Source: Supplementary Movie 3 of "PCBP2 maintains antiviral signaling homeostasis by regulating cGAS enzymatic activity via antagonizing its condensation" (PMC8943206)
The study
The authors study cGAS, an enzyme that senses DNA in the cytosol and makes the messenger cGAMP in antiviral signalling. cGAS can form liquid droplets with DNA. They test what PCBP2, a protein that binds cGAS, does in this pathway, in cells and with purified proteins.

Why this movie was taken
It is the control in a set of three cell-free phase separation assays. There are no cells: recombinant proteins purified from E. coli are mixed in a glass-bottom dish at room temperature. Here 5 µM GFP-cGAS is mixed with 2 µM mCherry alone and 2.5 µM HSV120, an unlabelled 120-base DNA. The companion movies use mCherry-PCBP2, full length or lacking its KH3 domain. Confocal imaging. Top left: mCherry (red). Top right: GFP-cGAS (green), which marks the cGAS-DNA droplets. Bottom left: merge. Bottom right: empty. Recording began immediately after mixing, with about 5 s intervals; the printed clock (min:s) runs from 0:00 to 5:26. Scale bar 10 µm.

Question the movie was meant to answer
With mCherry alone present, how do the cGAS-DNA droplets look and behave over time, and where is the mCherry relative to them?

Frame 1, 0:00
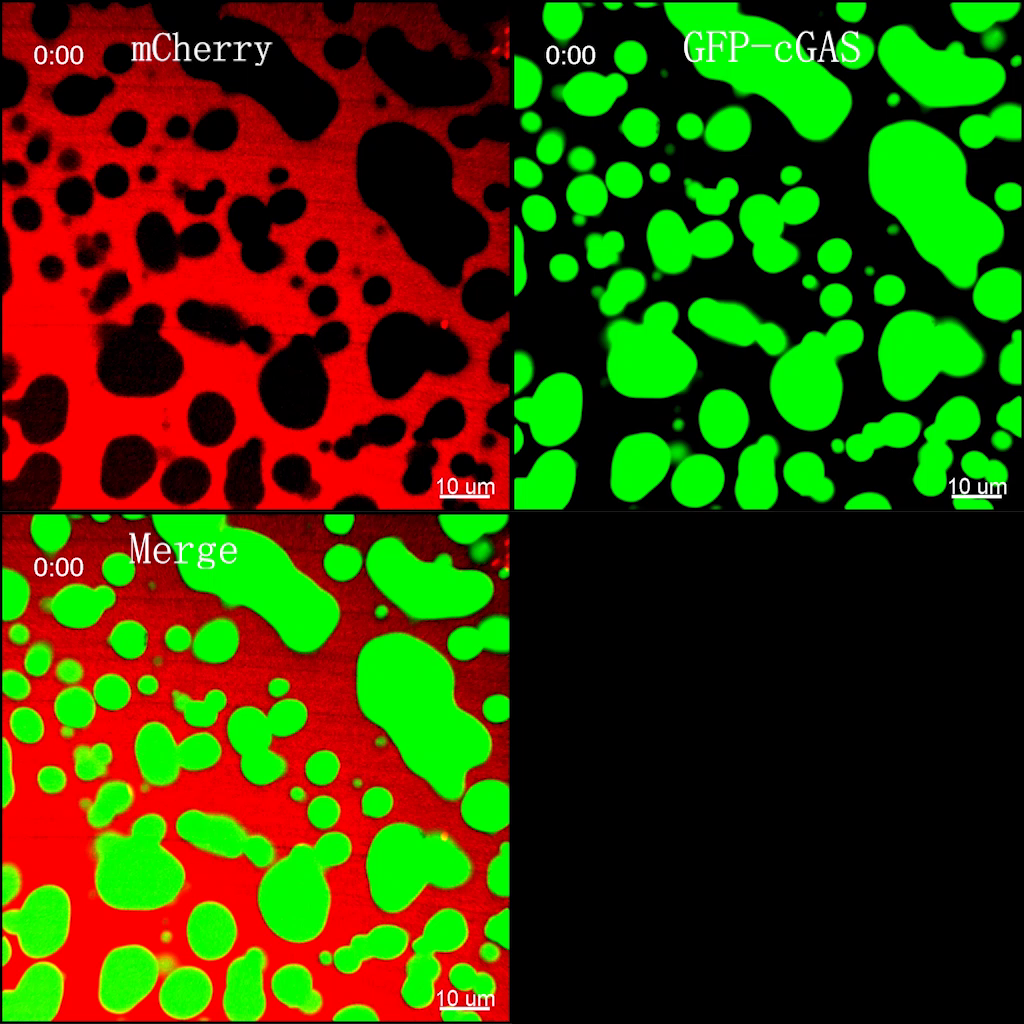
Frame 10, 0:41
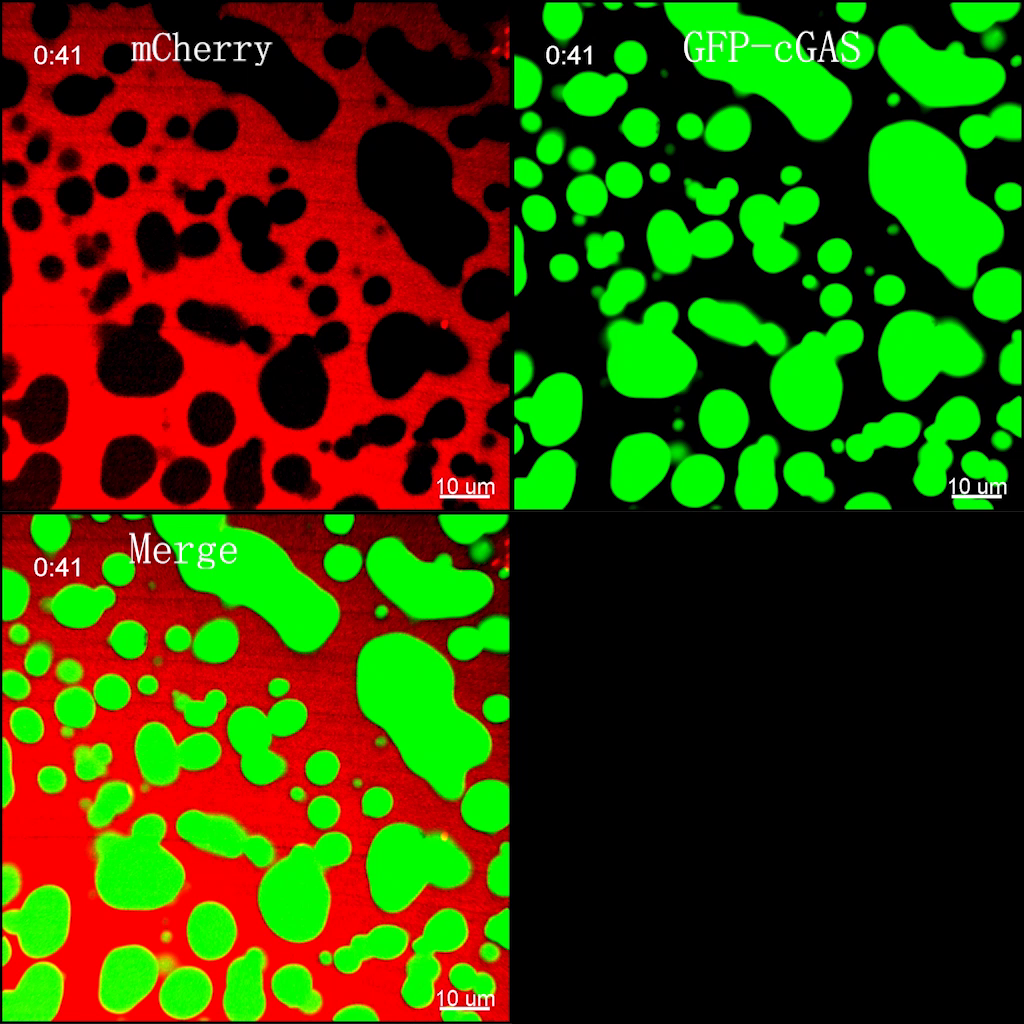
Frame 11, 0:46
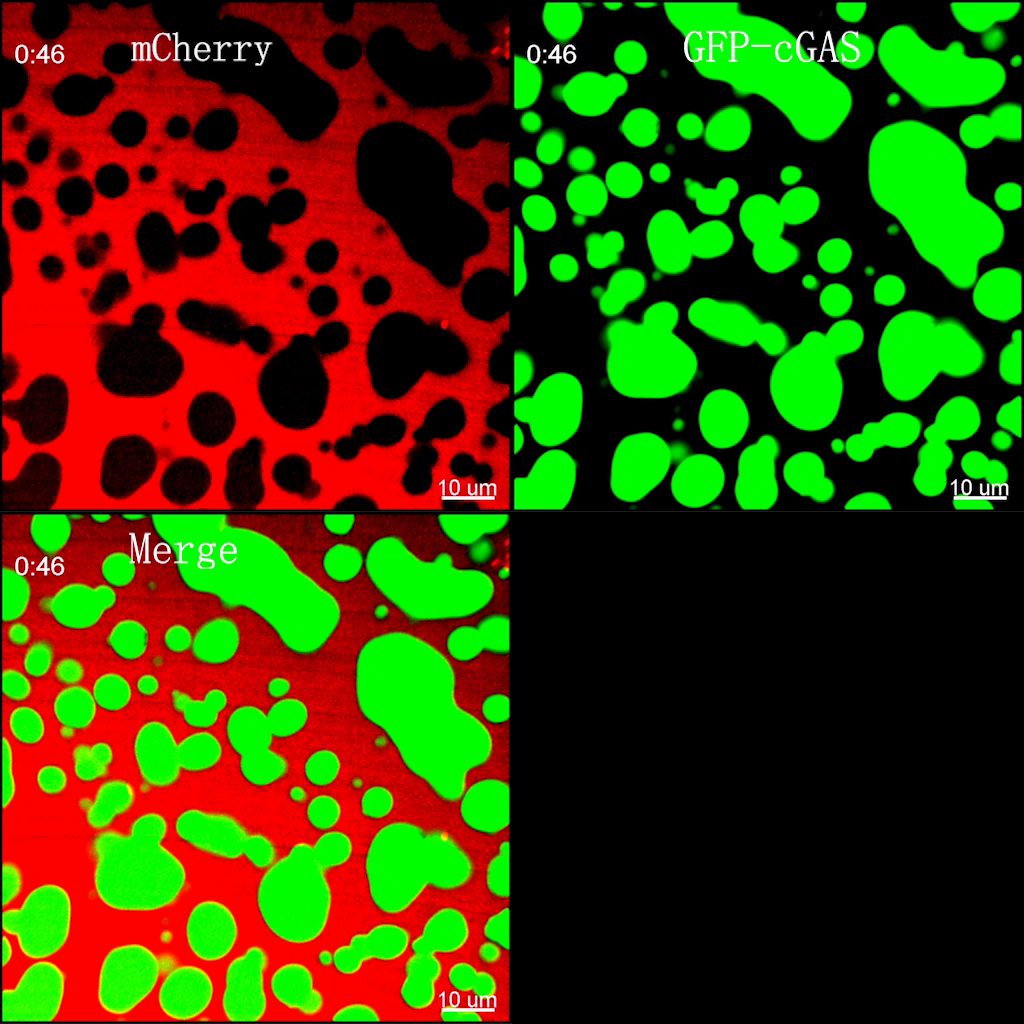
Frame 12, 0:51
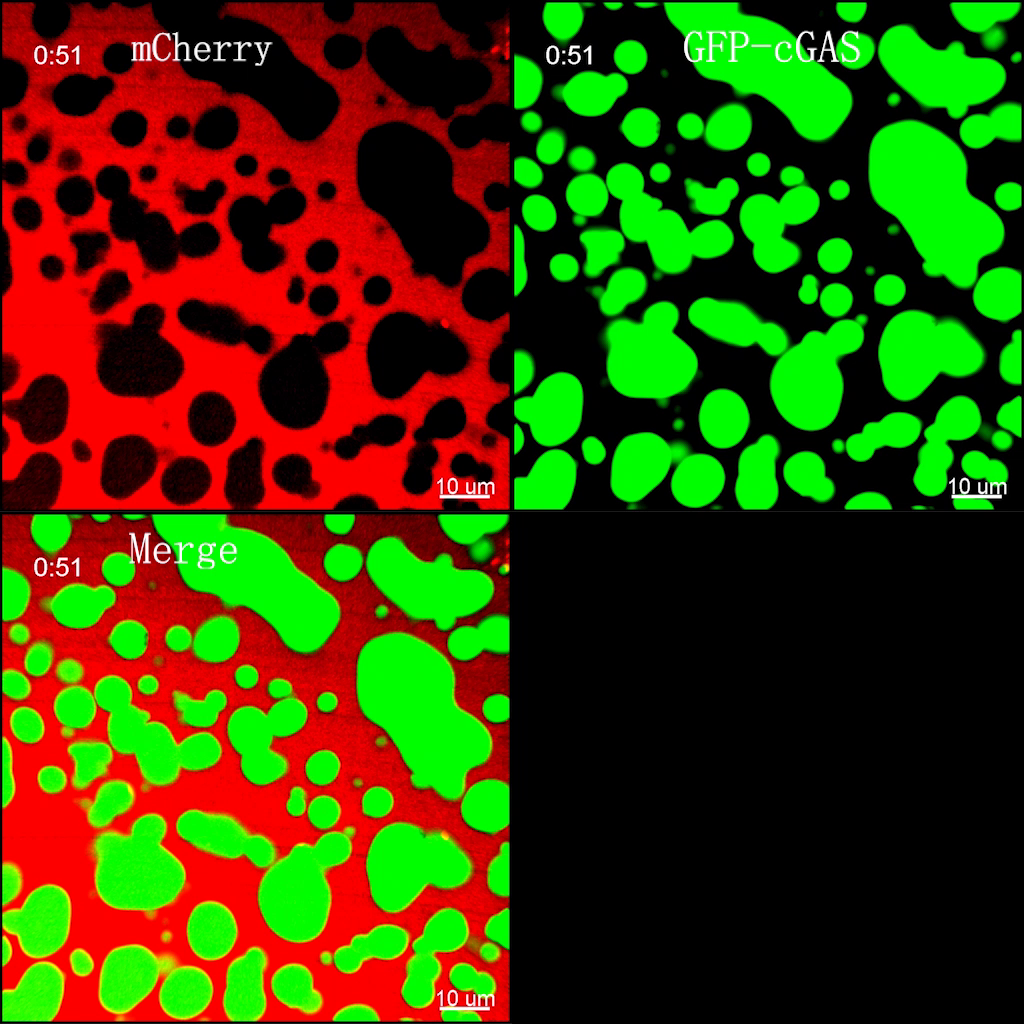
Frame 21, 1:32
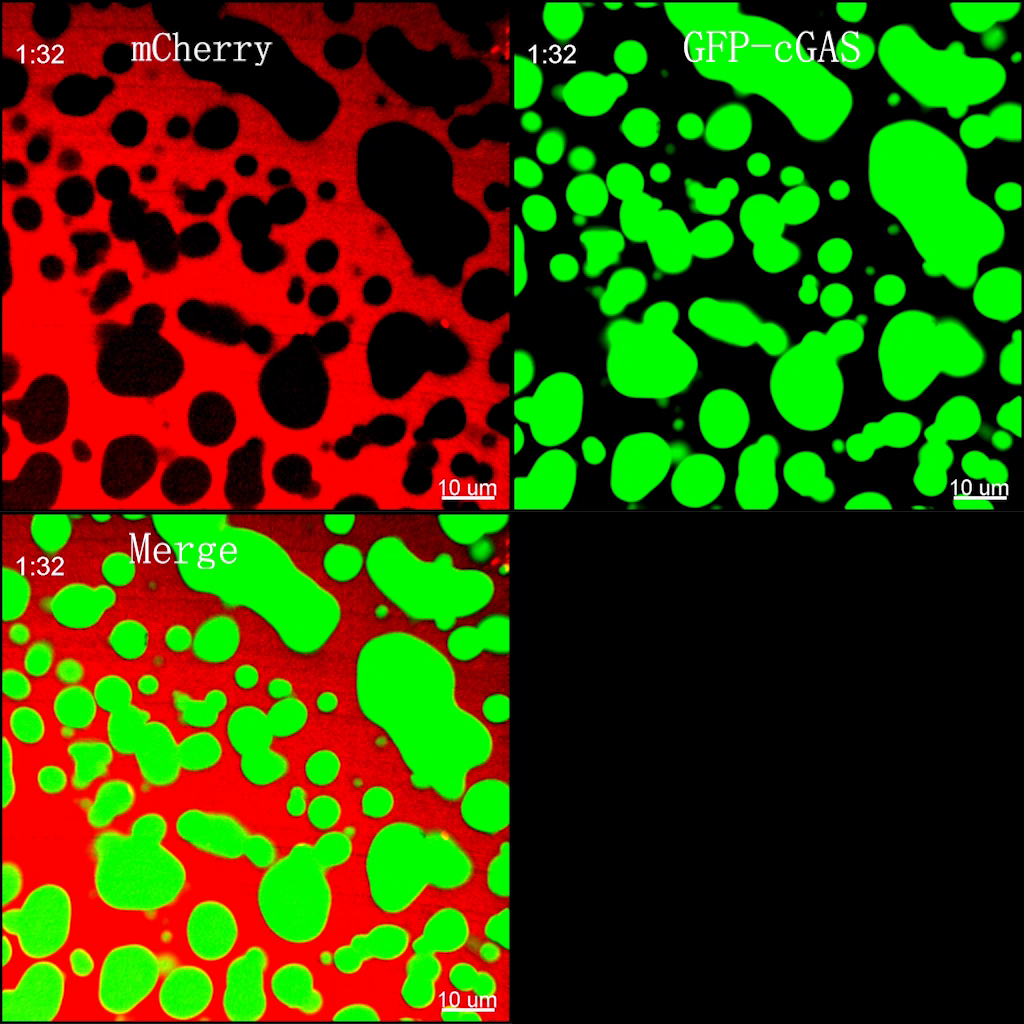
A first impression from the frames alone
Relaxation looks too slow to have made the bodies in the first frame. Fresh contacts between lobes a few µm across widen only from about 1.5 to 4.6 µm in 275 s, and lobes stay distinct. Yet the first picture, said to be taken right after mixing, already holds smooth round droplets above 10 µm and a body about 40 µm long. For a simple liquid, rounding time scales with size, so a material needing more than 5 min to round lobes of about 5 µm should need longer still to round bodies over 10 µm. Possible explanations: the dense phase was much more fluid in its first seconds and stiffened fast; big drops fused while suspended and slowed only after sticking to glass; or clock zero lags mixing. Fast early stiffening would be the novel case, because gel-like ageing of cGAS-DNA is reported over hours.

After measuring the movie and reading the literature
Big droplets probably formed before recording began
Joined cGAS-DNA droplets hardly round up in five minutes, but the seven largest bodies measured in the first picture were not round either and had probably formed and settled before recording began, so fast early stiffening is not needed, although neither the delay nor the cause of the slowness was tested directly.

First, what could not be tested: no independent mixing time, no bare droplets on passivated glass, no contact angle and no bleaching data. The one proxy for pinning, time already spent in the plane, did not predict slow relaxation once size was removed.

The reader saw a real thing. Large joined bodies in Movie 3 barely change: 0 of 7 above 12 µm are round at 0:00 and 0 of 7 at 5:26, and the 36 µm peanut keeps its neck, 14.9 to 15.3 µm. But the puzzle weakens. The first-frame bodies are smooth, not rounded, so they do not show that fast rounding once happened; the exception is one round 10.9 µm droplet. The quoted neck growth fits 1 of 6 fresh contacts, and that one nearly closed. The other five were already wide when first seen. The file holds only eight distinct pictures about 46 s apart, so early fusion is invisible.

Coverage at 0:00 is already 91% of its final value, and gains fall tenfold. With assumed densities and concentrations, that much material needs minutes to settle; pipetting shear or large early droplets would shorten this. A lag between mixing and clock zero is therefore likely, not shown. The caption says the opposite, and the paper's '5 min' panel is the same field late in the movie.

Is fast stiffening needed? Only Movie 4 has the time resolution, and its droplets carry a PCBP2 shell and none exceeds 12 µm. In 15 joins, relaxation over 40 s depended on size (rho -0.78) and not on age (rho 0.13; 0.07 given size). Two of five joins after about 3:10 still relaxed 33% and 51%. The other three relaxed only 13%, and one small subset leans towards slowing (rho -0.49, p 0.18, n=9), so weak ageing is not excluded. Both pairs followed for long slow well short of a sphere (AR 1.63 and 1.45), as pinning or elasticity would give.

Nearest known: Du and Chen, whose cGAS-DNA droplets form within 2 min, fuse, are mobile at 30 min and gel-like by 2 h. Glass adhesion of condensates is documented. What remains new is a rough minutes-scale shape record.

Verdict: most likely large bodies that formed and settled before recording in a slowly relaxing, possibly pinned, dense phase. Stiffening before the first picture stays possible at about 8%. Joins of bare droplets at known ages on passivated glass would decide.

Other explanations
1. Slow or elastic dense phase from the start, without rapid ageing (about 25% as the whole story; compatible with a lag). For: relaxation falls with size (rho -0.78, p 0.0006, n=15); all 5 joins relaxing 33% or more were 4.3 µm or smaller. Against: tau/d is not constant, 13-137 s/µm; 2 of 2 pairs followed long slow far short of a sphere, AR 1.63 and 1.45, which elasticity but not simple viscosity explains.
2. Pinning on glass as cause of slowness (inferred; about even with 1). For: little movement; adhesion is a known problem. Against: residence test negative.
3. Fast early stiffening (about 8%). For: 10 of 15 Movie 4 joins relaxed 13% or less in 40 s; the 3 latest are among them. Against: 2 of the 5 joins after about 3:10 still relaxed 33% and 51%; no overall age trend; large first-frame bodies are unrounded. Stiffening finished before the first picture cannot be tested here.
4. Held pictures cause the slowness (about 3%). They hide fast events, but shapes stay unchanged across 8 distinct pictures.

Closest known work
Nearest: PMC9417938 (opened), Du and Chen: cGAS-100 bp DNA forms µm droplets within 2 min, which fuse; bleaching recovery efficient at 30 min, much slower at 2 h, gel-like. Same: system, fusion, ageing. Different: no pair-relaxation measurement in the passages read. Left as new: only a rough shape-relaxation record over minutes, from another group's movies. PMC11145189 (opened): adhesion spreads condensates and can alter material properties; measures pair relaxation by AR; other condensates, and for one low-wetting system two passivations gave the same relaxation. PMC10131525 (opened): condensates with dsDNA incubated 5 min, then put on a glass dish; no relaxation data seen. PMC8514506 and PMC11788481 (abstracts only): viscoelastic fusion; arrested fusion in simulation.

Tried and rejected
Drift (at most 0.85 px). Timing fast fusion in Movie 3 (8 distinct pictures). Fig. S8e as time zero (same field as the movie). Residence in the plane as predictor of arrest (negative after size), so my earlier firm 'stuck to glass' wording is withdrawn. Age below 5.5 µm: rho -0.08, p 0.83, n=10; without one event -0.49, p 0.18, n=9. Linear back-extrapolation of Movie 4 coverage, about 245 s before 0:00: suggestive only. One neck probe (P6) missed its contact. Searches for fast cGAS-DNA ageing found none.

